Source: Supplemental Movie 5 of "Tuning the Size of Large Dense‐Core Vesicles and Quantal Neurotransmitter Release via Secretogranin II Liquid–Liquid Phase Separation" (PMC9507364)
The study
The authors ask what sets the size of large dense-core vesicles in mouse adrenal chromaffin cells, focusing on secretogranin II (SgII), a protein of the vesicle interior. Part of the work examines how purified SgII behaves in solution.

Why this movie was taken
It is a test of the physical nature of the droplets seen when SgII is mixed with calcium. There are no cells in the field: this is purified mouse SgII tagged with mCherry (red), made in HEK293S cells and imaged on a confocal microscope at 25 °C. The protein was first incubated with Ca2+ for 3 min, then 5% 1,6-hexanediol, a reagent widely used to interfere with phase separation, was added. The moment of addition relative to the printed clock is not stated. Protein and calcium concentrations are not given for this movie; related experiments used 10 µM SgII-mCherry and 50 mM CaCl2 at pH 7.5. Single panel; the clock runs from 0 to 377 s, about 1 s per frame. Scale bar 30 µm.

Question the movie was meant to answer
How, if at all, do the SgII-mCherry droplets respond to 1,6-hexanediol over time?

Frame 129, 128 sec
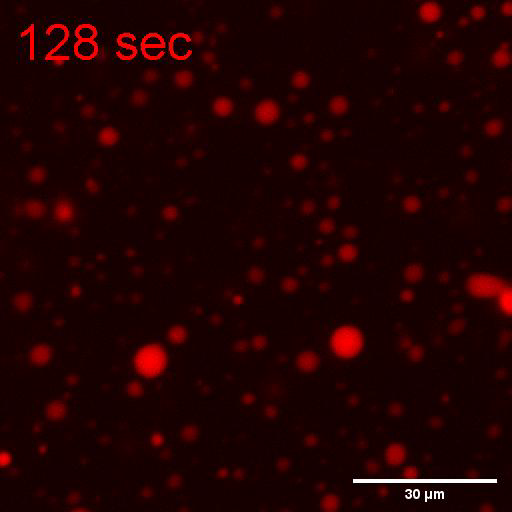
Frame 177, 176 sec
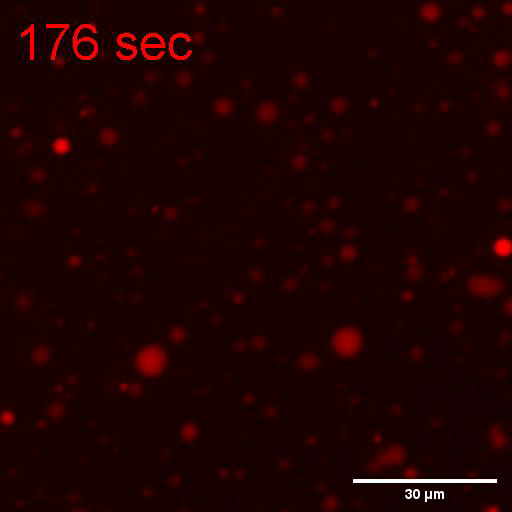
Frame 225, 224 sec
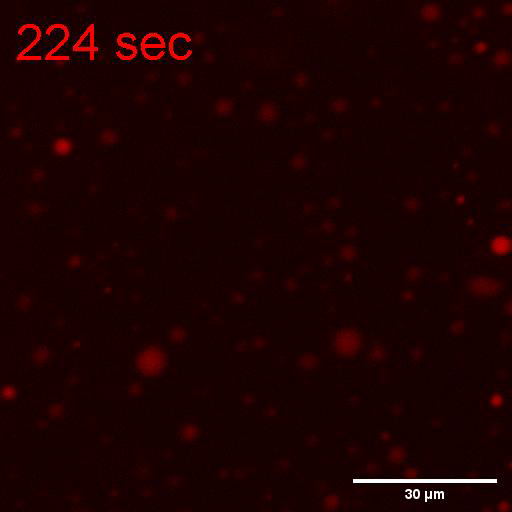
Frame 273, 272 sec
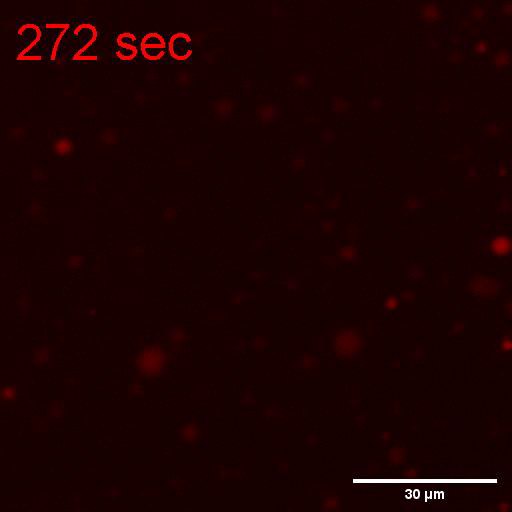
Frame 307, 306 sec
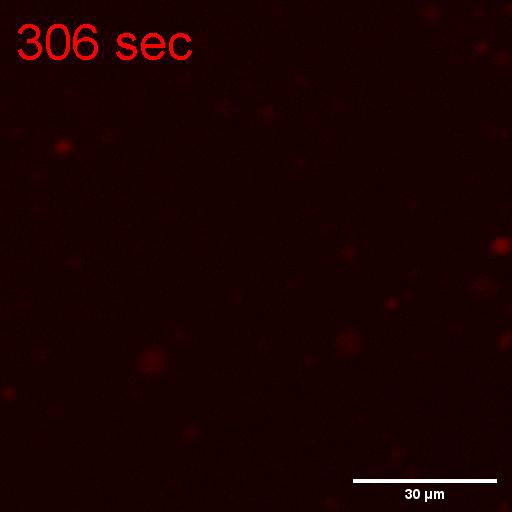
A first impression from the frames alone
Smaller late-arriving droplets outshine and outlast the largest settled ones. Seen: two droplets only a few micrometres across sharpen into focus between about 107 and 183 s. They stay much brighter than settled neighbours and are among the last bodies visible, after the two larger settled droplets have become faint patches. Established: under uniform surface-limited dissolution, small bodies should disappear first. Inference: loss depends on history or location as well as size. Candidates are less light exposure, later contact with hexanediol, loss promoted by the glass, or optical-section effects on flattened droplets. The left arrival was already over the scanned field while blurred, and one-photon scanning also illuminates out-of-focus planes, so lower light dose is a less complete explanation for it than for the one entering from outside the field.

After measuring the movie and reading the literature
Some late-landing droplets outlast bigger settled ones
In one recording of protein droplets being dissolved by a chemical, two small droplets that drifted down late stayed visible longer than the two largest droplets already lying there, so size alone does not decide which droplets last, but the cause is untested.

The observation holds for the two droplets named. Both come into focus late, at upper left and at the right edge, with half-maximum radii of about 1.5 and 1.8 um against 2.5 um for the two biggest settled droplets. At 260 s, 4 of 4 late arrivals followed to the end were brighter per pixel than both big droplets; by frame 366 only the two named ones, 2 of 4, clearly remained. The other two, which are smaller, vanished about when the big ones did. In summed light the left arrival only draws level with the big left droplet near 340 s.

There is a wider tendency. Relative to same-sized droplets at time zero, arrivals at 214-260 s keep a median 0.51 of initial brightness (n=23) and originally settled droplets 0.20 (n=42). The difference is not significant before 160 s, and the automatic arrivals include some mislinked tracks. Movie 3, without hexanediol, shows no arrival advantage; late on, arrivals there are slightly dimmer.

What removes the light? A cohort falls from 85 to 3.5 over 190 s here but goes from 87 to 95 in Movie 3 at the same frame rate, and background rises only here. The loss rate first rises and then falls. These favour release caused by the reagent over steady bleaching. Laser power is not stated, so a light contribution is not excluded.

Why do the arrivals last? This is untested. They came into focus bright, so I infer they had lost less while suspended, either because effective hexanediol reached them later or because resting on glass promotes loss. Against an immediate glass effect, the two named arrivals also fade more slowly than settled droplets after landing, while the two smaller ones fade as fast or faster. Against a lateral reagent front, fading shows no gradient across the field. Focus drift alone is unlikely, since small late-landing droplets are sharp and stationary, but there is no z-stack.

The paper plots only average loss, with a half-time of 32 s, and states 1-2 min in the text and 5 min in the movie legend. The nearest paper opened reports decay independent of droplet volume and warns of bias near coverslips; wetting and swelling of condensates are also known. What remains is a settled-versus-late comparison in a hexanediol assay, from one movie: a useful caution about coverslip assays, not a demonstrated property of SgII.

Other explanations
1. Less light exposure, about 15-20%. For: settled droplets were scanned longest; fading without much shrinkage resembles bleaching; the right arrival came from the field edge; flow (about 130 px in 48 s by eye) means a suspended droplet may have spent only about a minute in the field. Against: no fading in Movie 3, but laser power is not stated for either movie, so this is not excluded; rising background and rise-and-fall of the rate; left arrival was already over the field while blurred.
2. Later hexanediol contact through incomplete mixing, about 35% (part of the best explanation). For: the Methods say reagent was added to the solution after 3 min; flow continues; some arrivals after 200 s keep time-zero brightness for their size. Against: no spatial gradient in fading (n=114, slopes about one standard error or less); reagent added from above should meet suspended droplets first (inference).
3. Glass-favoured loss, about 25-30% (part of the best explanation). For: fading at near-constant footprint. Against: the two named arrivals fade more slowly than settled ones once landed.
4. Focus drift or optical sectioning alone, about 10-15%. For: large settled droplets have broad edges, 1.6-1.8 um vs 1.0-1.2 um for arrivals; no z-stack. Against: small arrivals that land after 200 s are sharp and stationary; no such difference in Movie 3.
5. Size alone, under 5%: smaller settled droplets do fade faster (slope -0.0034 +/- 0.0008 per s per um), and the two named arrivals reverse this.
6. Display saturation, under 5%: affects the start, not ranking after 170 s.

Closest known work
Nearest opened: PMC9400878 (passages). Fuel-driven coacervate droplets decay at about the same time with a rate constant independent of volume, and imaging near a coverslip biases which droplets are seen. Same: droplet lifetime is not simply set by size. Differs: chemical fuel in microfluidic drops, no hexanediol, no settled-versus-late-landing comparison. What is left as new is that comparison in a hexanediol assay, in one movie.
PMC9507364 (source, opened): average fading in hexanediol only.
PMC11733949 (passages): condensates may swell or dissolve when destabilised and tend to wet surfaces; salt, at equilibrium.
PMC11865504 (passages): large droplets at the bottom shrink while small ones form above; active fuel-driven system.
PMC10586374 (passages): condensates wet and spread on common surfaces.
PMC11082165 (passages): droplets dissolve as a pH front passes.
PMC11145189 and PMC5600401 (abstracts only): glass adhesion alters condensates; pinned-contact evaporation.
My seven searches cover openly licensed titles and abstracts only.

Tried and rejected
A check used coordinates that included the tile header; replaced by a check. The raw track list mixes landings with re-linked settled droplets, so a size-normalised comparison was used; it is not significant before 160 s. Clipped-profile scaling did not separate thinning from density loss. A spatial trend of fading was not found. Equal fading after landing, which I first wrote, does not hold for the two named arrivals, which fade more slowly. The faster log decay at the end was not interpreted, because a display black level can cause it. In Movie 3 at 160-214 s arrivals were slightly dimmer than settled droplets (0.92 vs 1.09, p=4e-7), the opposite direction.

